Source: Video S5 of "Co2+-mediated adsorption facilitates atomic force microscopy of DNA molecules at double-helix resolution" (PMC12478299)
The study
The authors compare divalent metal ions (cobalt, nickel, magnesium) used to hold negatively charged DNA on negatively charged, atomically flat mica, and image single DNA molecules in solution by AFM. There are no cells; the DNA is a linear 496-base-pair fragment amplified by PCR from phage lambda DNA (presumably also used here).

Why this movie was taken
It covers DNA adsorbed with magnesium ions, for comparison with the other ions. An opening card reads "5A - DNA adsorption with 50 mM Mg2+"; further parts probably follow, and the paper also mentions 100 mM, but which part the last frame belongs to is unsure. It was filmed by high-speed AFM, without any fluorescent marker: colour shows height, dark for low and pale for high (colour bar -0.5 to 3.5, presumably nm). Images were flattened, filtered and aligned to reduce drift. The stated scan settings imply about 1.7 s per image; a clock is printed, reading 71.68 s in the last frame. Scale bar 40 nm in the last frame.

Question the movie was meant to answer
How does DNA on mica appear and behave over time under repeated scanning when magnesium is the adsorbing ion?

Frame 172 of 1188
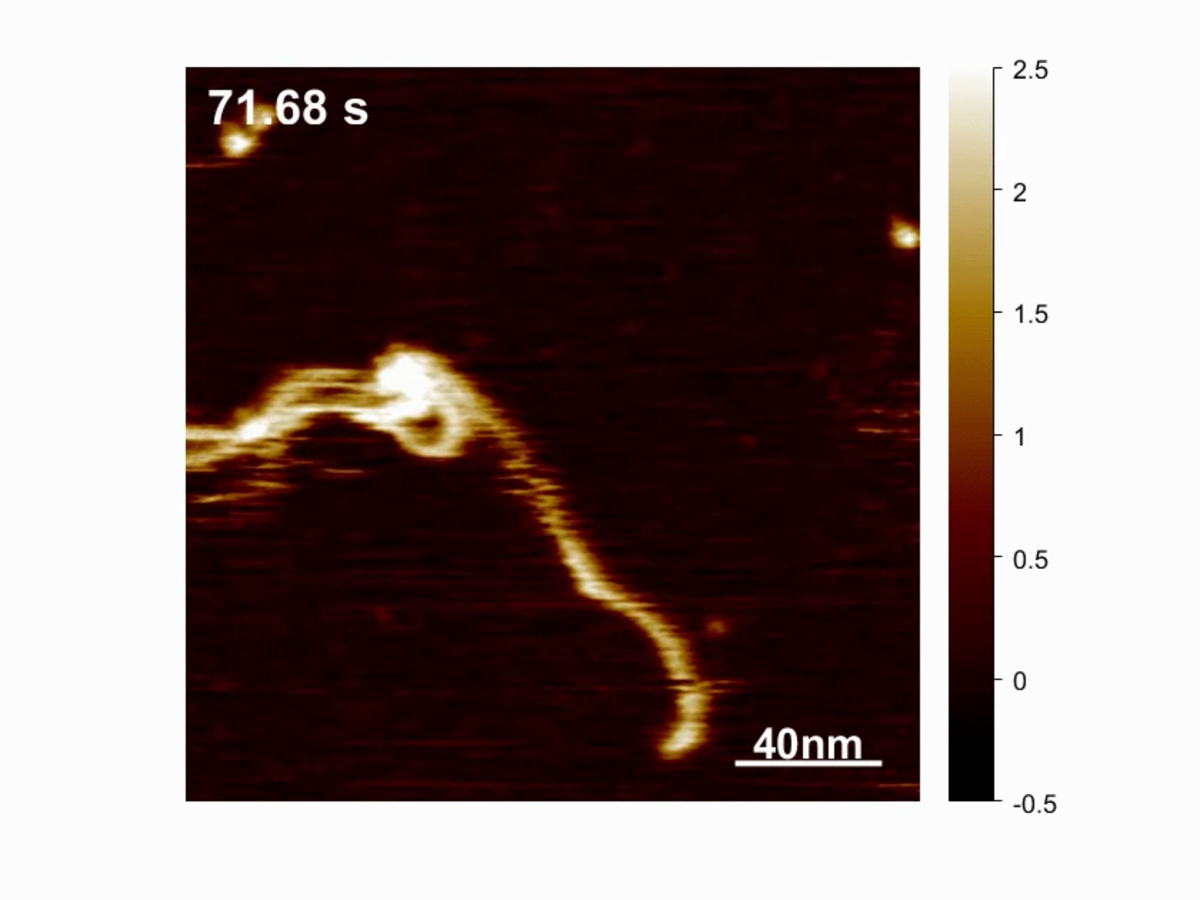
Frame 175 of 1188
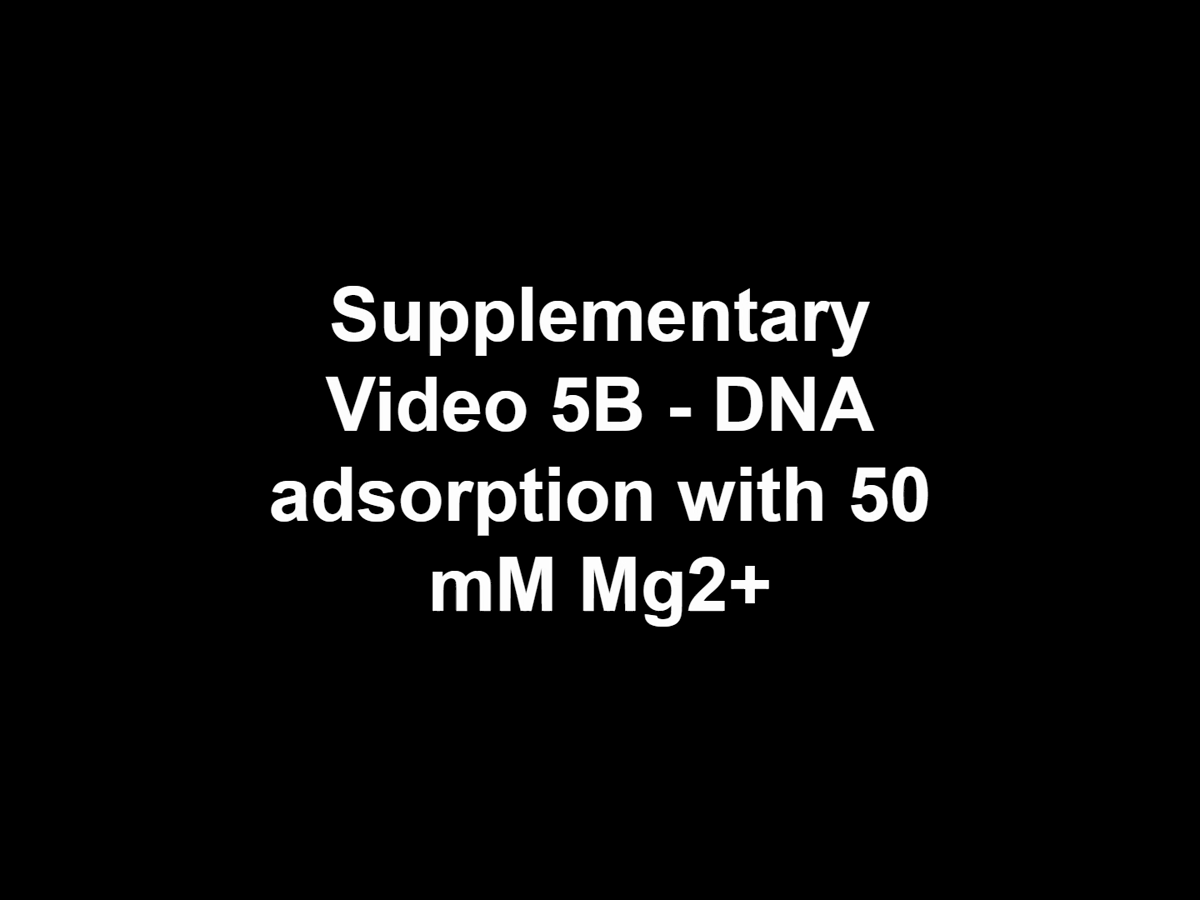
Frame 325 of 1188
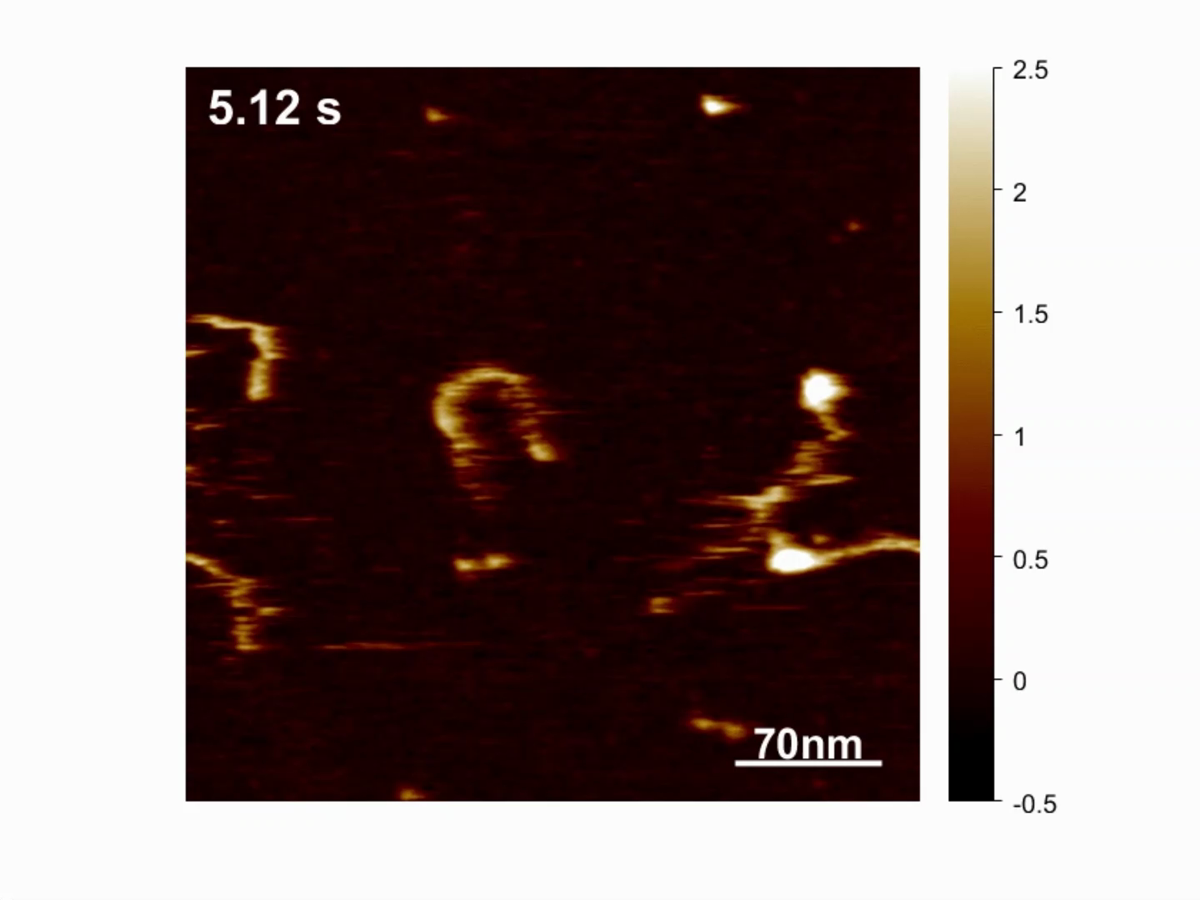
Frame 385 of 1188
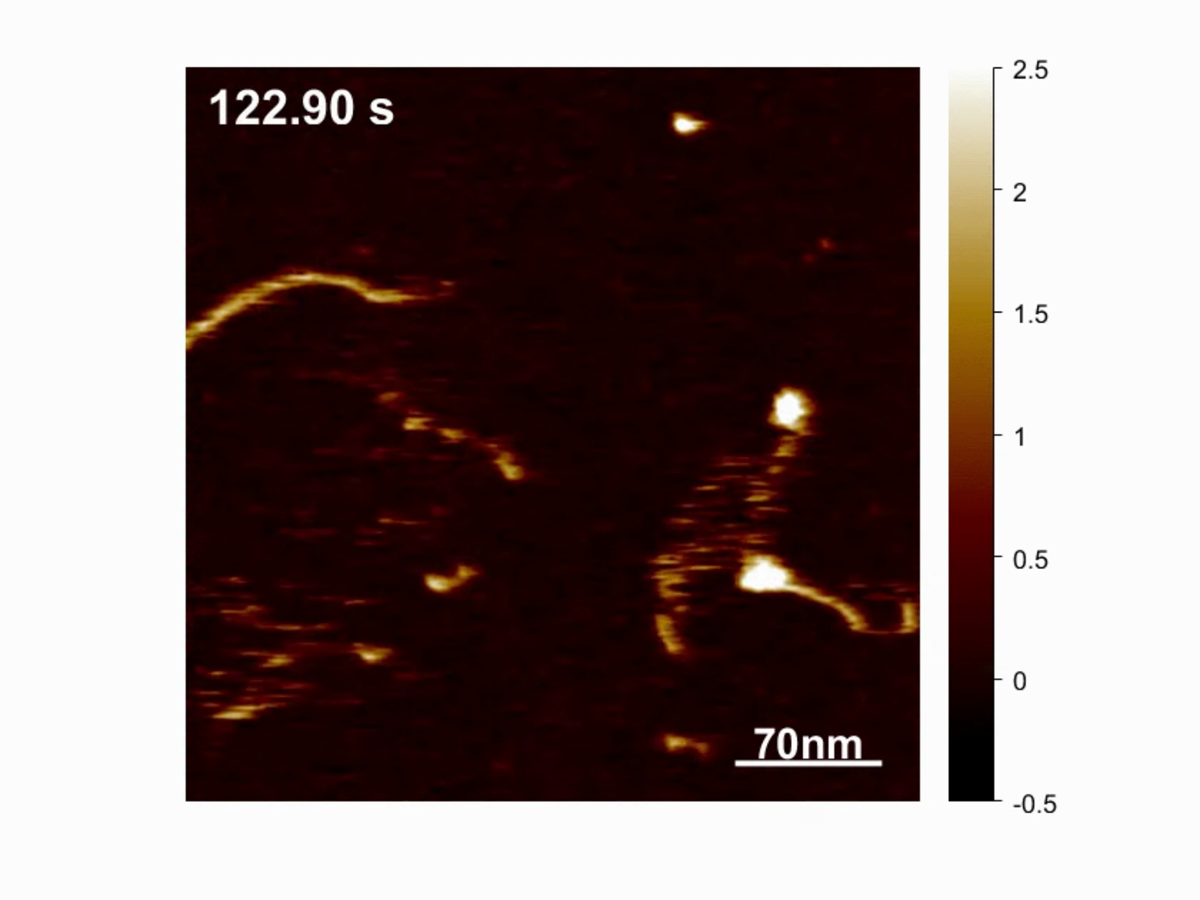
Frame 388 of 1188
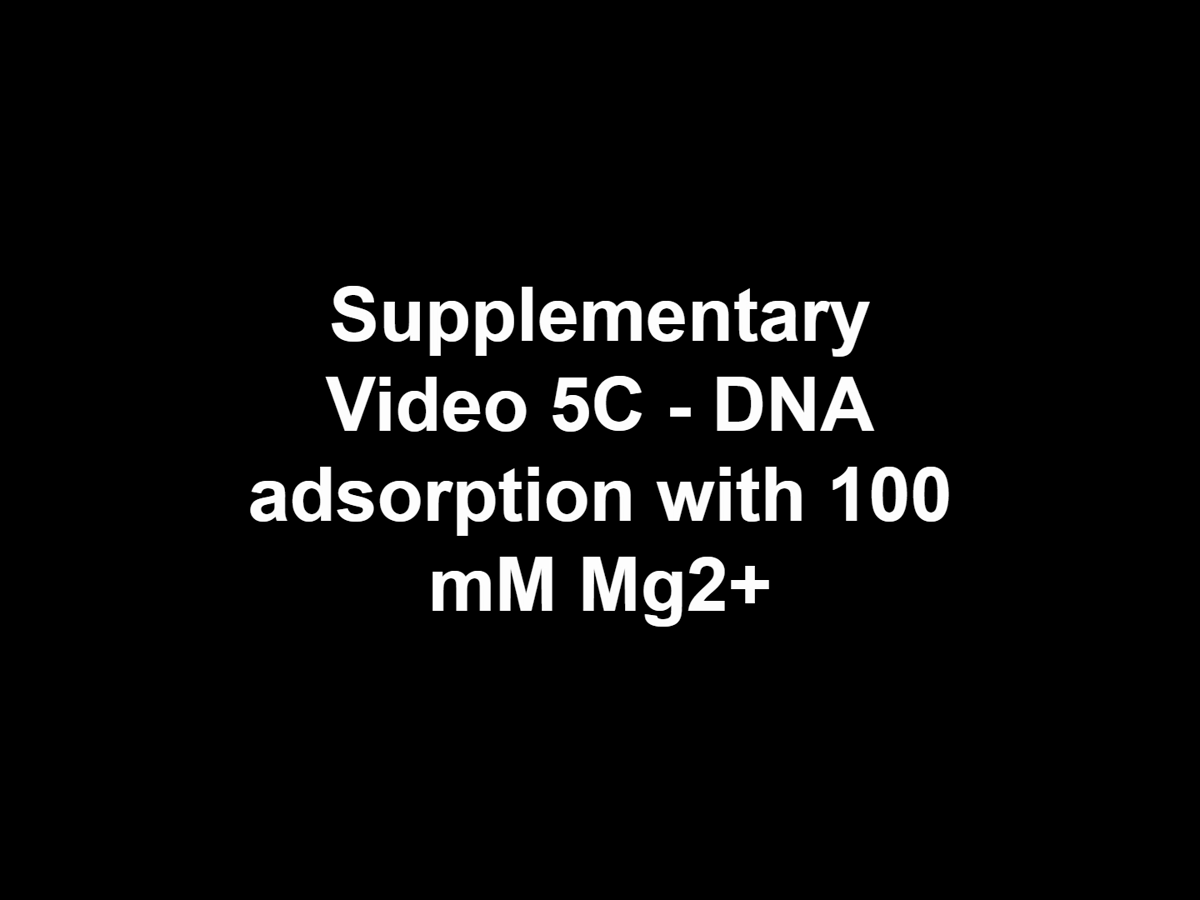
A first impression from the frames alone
One DNA end is the strongest anchor, the reverse of the loose ends elsewhere. Seen: one end of the central duplex stays within about 2-3 nm of its place relative to the upper tall lump for two minutes, while the rest forms a crown, straightens, re-bends and frays. In 5C the ends are usually the first parts to let go. Known: an end has contacts on only one side, so it should peel most easily if all contacts are equal. Inference: this end probably sits on something special, such as a mica defect, an adsorbed particle, or a frayed or single-stranded terminus that binds more strongly. Mg2+ contacts may therefore be far from uniform along a duplex.

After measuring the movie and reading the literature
One DNA end pivots on a sticky spot
In one magnesium recording, one end of a single short DNA stays fixed to within about 2-3 nanometres for two minutes while the rest flails; a second spot nearby keeps holding other parts of the same molecule, which suggests, without proving, that some spots on the mica are stickier than others.

What cannot be shown comes first. The DNA end in question never leaves its place, so the mica beneath it is never seen bare, and this is one molecule. The cause is inferred.

A 496-bp DNA held with 50 mM magnesium changes shape for two minutes while one end stays still. That is real. In 21 distinct images, after drift correction on immobile particles, the end's peak has an SD of 0.5-0.6 nm and a range near 2 nm. With the upper lump alone as reference the range is 3.1-3.6 nm, like particle-to-particle scatter. It is occupied in 21 of 21 images under four drift references.

The claimed contrast with loose ends elsewhere fails. Of four ends measured in Video 5, two are still, including the tucked end in 5C, and two move. The paper's Fig. 5A also shows one still and one moving end, in cobalt. Ends as such are not shown to be strong anchors.

A second spot supports a surface explanation. It lies 51 nm from the end and holds the molecule's interior in 9 of 9 early and 10 of 12 late images; elsewhere on the same circle late occupancy is at most 1 of 12. Occupancy dips at intermediate distances and rises again near the spot, so a preferred direction explains it poorly. The DNA length from end to spot falls from 79-86 nm through 67-71 to 48-54 nm: different parts of the DNA used one surface place.

Evidence against a strong version: I chose that spot after seeing the data, and its near-continuous occupancy is partly mere persistence. It is empty in just two images, one of them the last, so only one release and return is seen; that vacancy disappears with one of four drift references. The longest trace is 138 of 169 nm, so the fixed point may lie inside the true terminus.

The end's height, 1.9 nm, resembles pinned duplex and gives no sign of a tall particle, though a small one is possible. Tip force may drive the swinging; the paper says magnesium imaging depended on it. This was not tested.

The paper attributes variable mobility at low cobalt to patches of stronger adsorption, and a surface-force study proposed partly attached DNA with loops and tails in magnesium. What is left as new is a local measurement of such pinning in one molecule. Many molecules, and bare anchor sites re-imaged, would decide it.

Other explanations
1. A small adsorbed particle clamps the end (about 0.22). For: a tall lump in the same field tethers another DNA at one point, and the end is taller than moving duplex. Against: no taller than pinned duplex at B, where no particle shows when empty. A particle smaller than the duplex cannot be excluded.
2. The terminus itself binds more strongly, by fraying, single strand or chemistry (about 0.08). For: pinned at or near an end. Against: primers listed without modification; Phusion normally leaves blunt ends (established knowledge); 2 of 4 measured ends move. One molecule cannot exclude it.
3. No special site: chance survival of one adsorbed stretch, with slow friction at B (about 0.14). For: B is occupied almost continuously, so much of its record is persistence, not independent recapture. Against: the contour at B changed by about 30 nm while the place did not.
4. Registration, splicing or colour-scale artefact (about 0.01). Against: four drift references agree on the end; 21 distinct images; about 1.9 nm is below the 2.5 nm ceiling.
Tip force may drive much of the swinging (streaks; paper's force remark); untested, and it does not by itself explain the fixed point.

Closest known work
Nearest: PMC12478299 (opened, source). Same: patchy adsorption inferred from variable mobility, and one still and one moving end visible in Fig. 5A. Different: for Co2+, without localising any site.
PMC4326959 (opened): surface-force study proposing that in MgCl2 DNA forms trains attached to mica with the other segments as free loops or tails, flat in CoCl2. Same: partly attached DNA in Mg2+. Different: ensemble, no single-molecule site.
PMC6964798 (opened): same primer sequences but biotinylated, on polymer-coated mica; no pinned end in the passages read.
PMC12058615 (opened): HS-AFM of DNA origami on mica; no single-duplex pinning in the passages read.
PMC7496922 (abstract only): HS-AFM tip can disrupt binding.
Left as new: nanometre-scale position and persistence of one end anchor and one interior-holding spot for one duplex in 50 mM Mg2+.

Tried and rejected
Raw averages mislead: drift makes the left molecule's lower end look fixed, but after correction it moves from about 21 to 5 nm in x. A bump under the end was not separable from pinned duplex height. The first 5C lower-end tracker jumped to a particle and was redone. The 15.4 and 76.8 s contour traces were excluded. Maps of other movies include failed registration. My earlier wording 'repeatedly catches and releases' is withdrawn: only one release and return is seen, and it is sensitive to drift reference.

